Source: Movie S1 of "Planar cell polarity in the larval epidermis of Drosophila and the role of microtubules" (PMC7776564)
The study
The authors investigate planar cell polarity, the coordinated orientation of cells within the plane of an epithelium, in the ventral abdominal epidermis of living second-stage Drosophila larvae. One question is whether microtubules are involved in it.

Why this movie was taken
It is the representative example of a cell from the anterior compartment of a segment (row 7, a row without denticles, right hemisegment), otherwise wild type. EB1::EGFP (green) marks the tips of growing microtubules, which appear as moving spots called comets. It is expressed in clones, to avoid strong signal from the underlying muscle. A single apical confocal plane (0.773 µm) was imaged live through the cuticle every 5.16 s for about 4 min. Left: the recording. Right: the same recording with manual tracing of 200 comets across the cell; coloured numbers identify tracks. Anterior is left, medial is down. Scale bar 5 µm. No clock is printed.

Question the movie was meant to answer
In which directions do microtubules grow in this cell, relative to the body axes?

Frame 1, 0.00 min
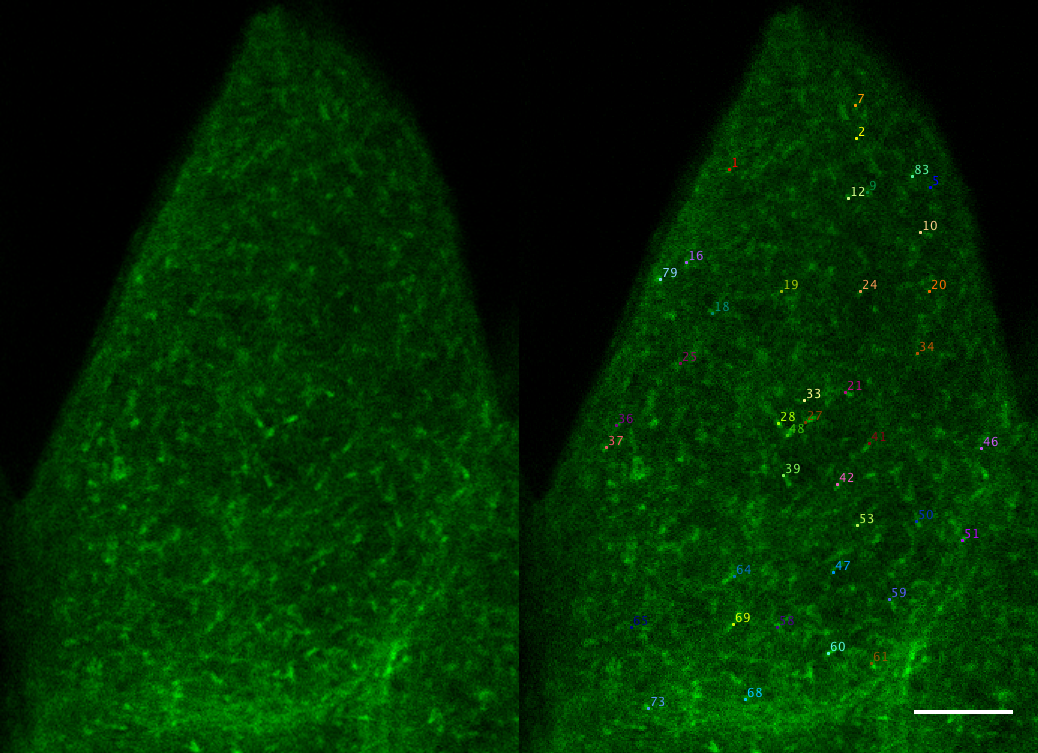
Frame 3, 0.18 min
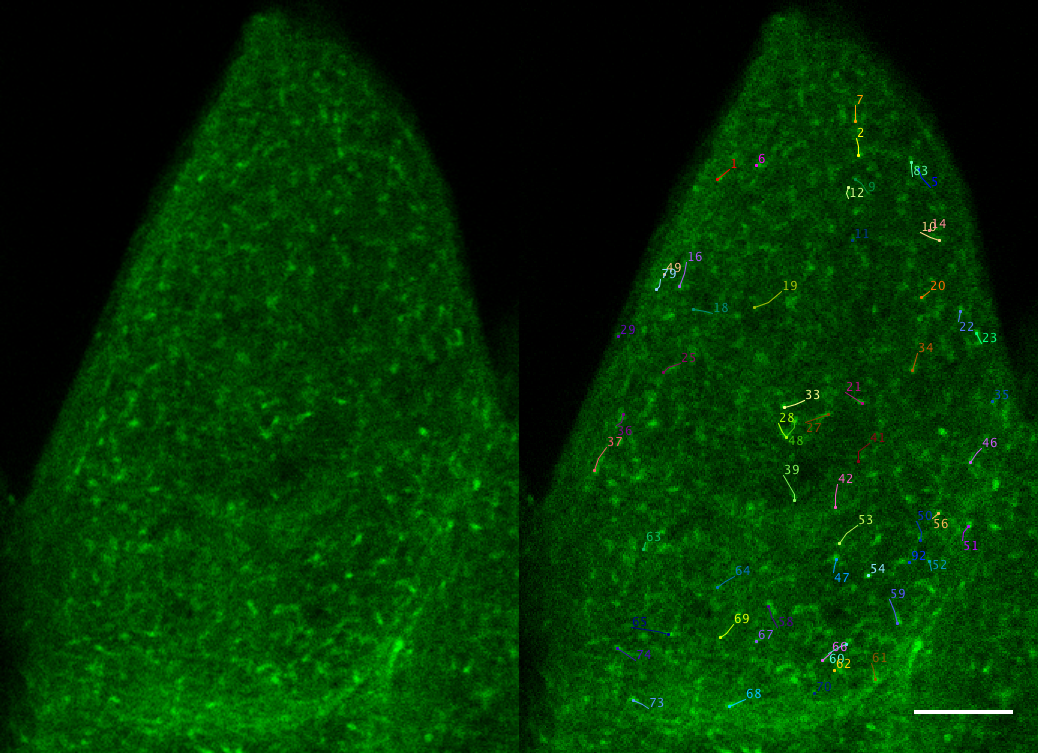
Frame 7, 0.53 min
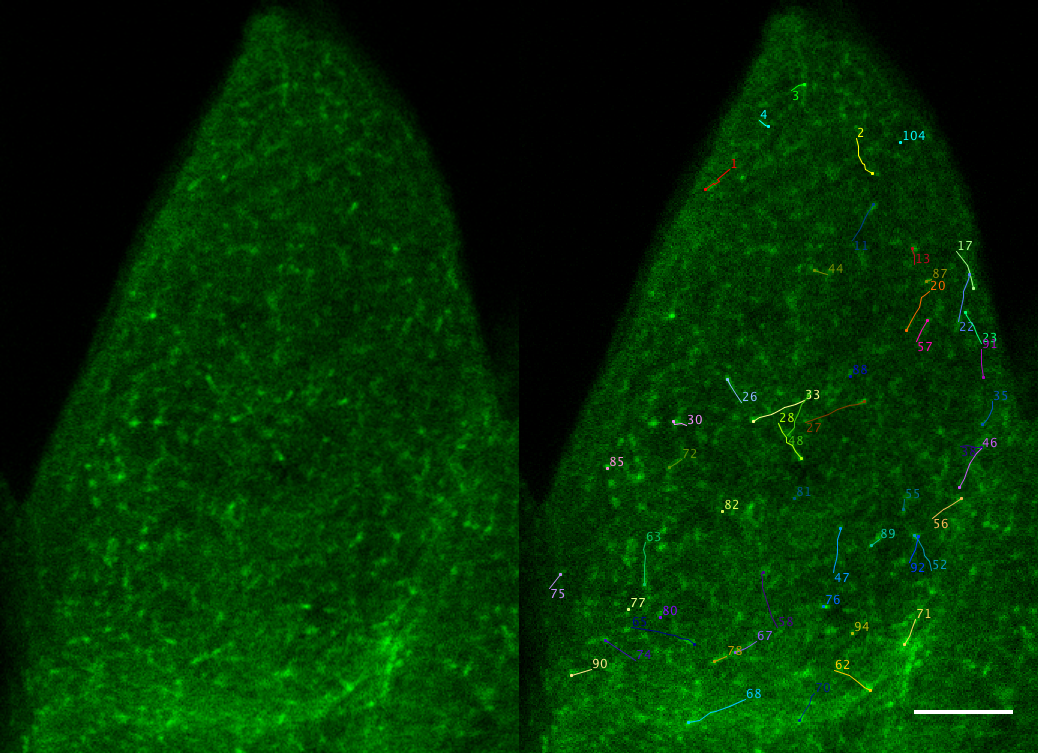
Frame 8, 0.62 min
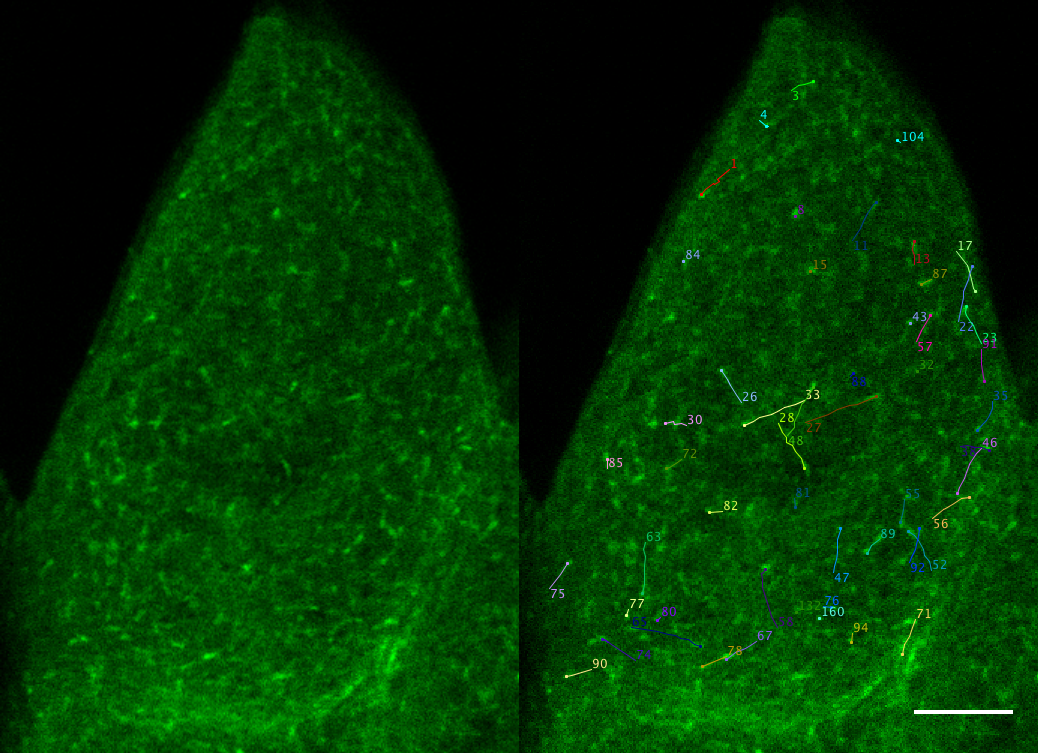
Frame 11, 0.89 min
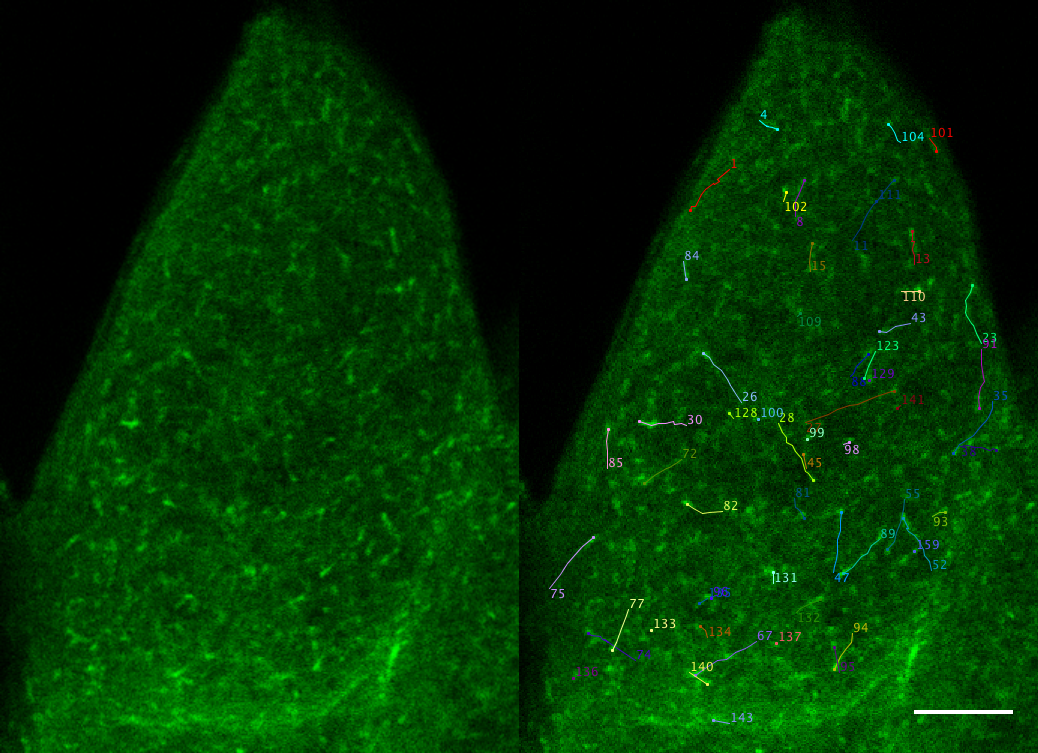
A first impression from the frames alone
Plus ends repeatedly radiate from one small central zone, like a weak apical aster. At the first frame four traced tips lie within about 1.5 µm of each other and then leave in four directions: 33 anteriorly, 27 posteriorly, 28 medially and 48 laterally. Between about 0.8 and 1.5 min more tracks start within roughly 2-3 µm of this zone and also head outward (98 and 99 posteriorly, 100 anteriorly, 45 laterally, 177 medially). The notes describe starts as scattered, with no organiser. Non-centrosomal nucleation or minus-end anchoring sites are known in differentiated fly epithelia, so a diffuse central one is plausible; that is inference. Caveats: the frame-1 tracks were already growing, tracing was done by hand, and opposing tips such as 52 and 178 also meet nearby.

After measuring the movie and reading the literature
Microtubules may grow outward beside one cell's nucleus
In one of the two fruit-fly larval skin cells filmed, growing microtubule tips within about 3 micrometres of a spot beside the cell's dim central oval (probably the nucleus) mostly headed away from it, but the four tips that first suggested this mostly headed inward and the second cell shows no such pattern.

The claim is that plus ends radiate from a small zone beside the dim oval in the middle of a larval epidermal cell. What is kept is narrower: in one of the two cells filmed, tips within about 3 µm of that zone mostly grow outward. The cause is untested, because there is no minus-end or nuclear marker.

The first reader's main evidence fails. Hand traces can be read exactly from the overlay (187 usable tracks). The four frame-1 tips are close, but three of the four head inward across the group, and no shared origin fits. Hand-track starts per traced point are not unusually dense at 2-3 µm. Few hand tracks remain once the named ones are removed, and they do not help.

The test the reader proposed, run on the untraced panel, was kinder. Correlating neighbouring frames, without tracking, put the cell's strongest divergence over the whole movie about 1 µm from the zone, outward in eight of nine successive blocks. An automatic tracker, which agrees with hand directions 99 to 1 where both follow a comet, found 14/16 to 24/26 outward within 3 µm depending on threshold, and 9/11 to 19/21 without the named tracks.

Tips can follow the same path, so I flipped such groups together. The cell-wide peak then passes at the low threshold (24/25 tracks in 13 groups, p=0.0017) but not at the middle one (p=0.28). Frames 19-46 alone give 0.057 and 0.34. At the reader's fixed point, those unused frames are still outward 15/17 and 9/10, while the reader's own window gives only p=0.053. Starts exceed ends within 2 µm, 20 to 6 or 14 to 2; start density itself is only moderately high.

The second movie counts against generality. In that posterior-compartment cell no site passes the grouped test, and the dim area is neutral or inward. An anterior-compartment repeat cannot be examined here.

A chance patch in a mosaic of polarities therefore remains the leading rival; a sink lies about 4 µm away. A minus-end zone, or microtubules rising over the nucleus from deeper, are alternatives. The source is diffuse (median miss 1 µm) and no distinctive static spot marks it.

The paper plots angles only, in Figures 8, S4, S5 and S6, and never asks where growth starts. The nearest result opened is in pupal histoblasts: repeated EB1 outgrowths from the same spots, read as possible small asters at Patronin foci. What is left as new is one larval cell, worth checking first in the authors' other eighteen recordings.

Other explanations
1. Chance patch in a mosaic of polarities (about 45%, now the leading rival). For: sources and sinks occur elsewhere, with a sink about 4 µm away; grouped cell-wide p is 0.28 at the middle threshold; frames 1-18 peak elsewhere in the cell; the P cell lacks it. Against: a fixed point chosen from frames 1-18 still gives 15/17 and 9/10 outward in frames 19-46; 8 of 9 blocks outward.
2. Nuclear dome or focal geometry (about 15%): tips climb over the nucleus and enter the plane there. It can explain extra starts. By inference it cannot alone favour outward over inward headings, because both are equally visible; deeper minus ends would then be implied. Untested: one 0.773 µm plane.
3. Hand-tracing and reader selection: explains the frame-1 story, which fails; does not explain automatic, later comets. About 10% for the remaining bias.
4. A residual centrosome: the nearest static spot, (436,268), is one of 118 in the cell, and the 1 µm miss argues against a point. Deeper planes untested.
5. Drift: excluded.

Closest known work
NEAREST OPENED: PMC8335404 (passages), pupal abdominal histoblasts, EB1-GFP: many discrete sites and no single astral origin, yet multiple outgrowths from the same spot, which the authors say could be small astral-like networks at apical Patronin foci. Same: local radial EB1 growth in fly abdominal epithelium. Differs, and all that is left as new: a larval epidermal cell, one diffuse zone beside the dim oval, lasting about 4 min, n=1 cell.
PMC12697561 (opened, passages): embryonic germband perinuclear non-centrosomal microtubules that move apically. Same: nucleus-linked arrays; differs: stage, and no EB1 source map in the passages read.
PMC6162459 (opened, passages): review of fly organising centres, including perinuclear arrays in larval muscle; passages found describe none in larval epidermis.
PMC4943857, PMC4958304 (abstracts only): Patronin/Shot minus-end sites in oocyte and apical epithelium.
PMC7776564: source paper, no spatial map.

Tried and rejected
Frame-1 quartet as an aster: rejected. Hand-track whole-cell scan: no convincing global peak at the zone; the smallest global p (0.01) was at another site. Start density per hand-track point: ordinary at 2-3 µm. Clipped-intensity tracker with 2,147 detections per frame: discarded, rebuilt at about 400. Two runs gave no output. Distinctive static organiser spot: not found. Repeat at the P cell's dim area: not found. Grouped null at the middle threshold: cell-wide peak not significant, p=0.28. Bias in the reader's own window 1-18: only p=0.053 under the grouped null.

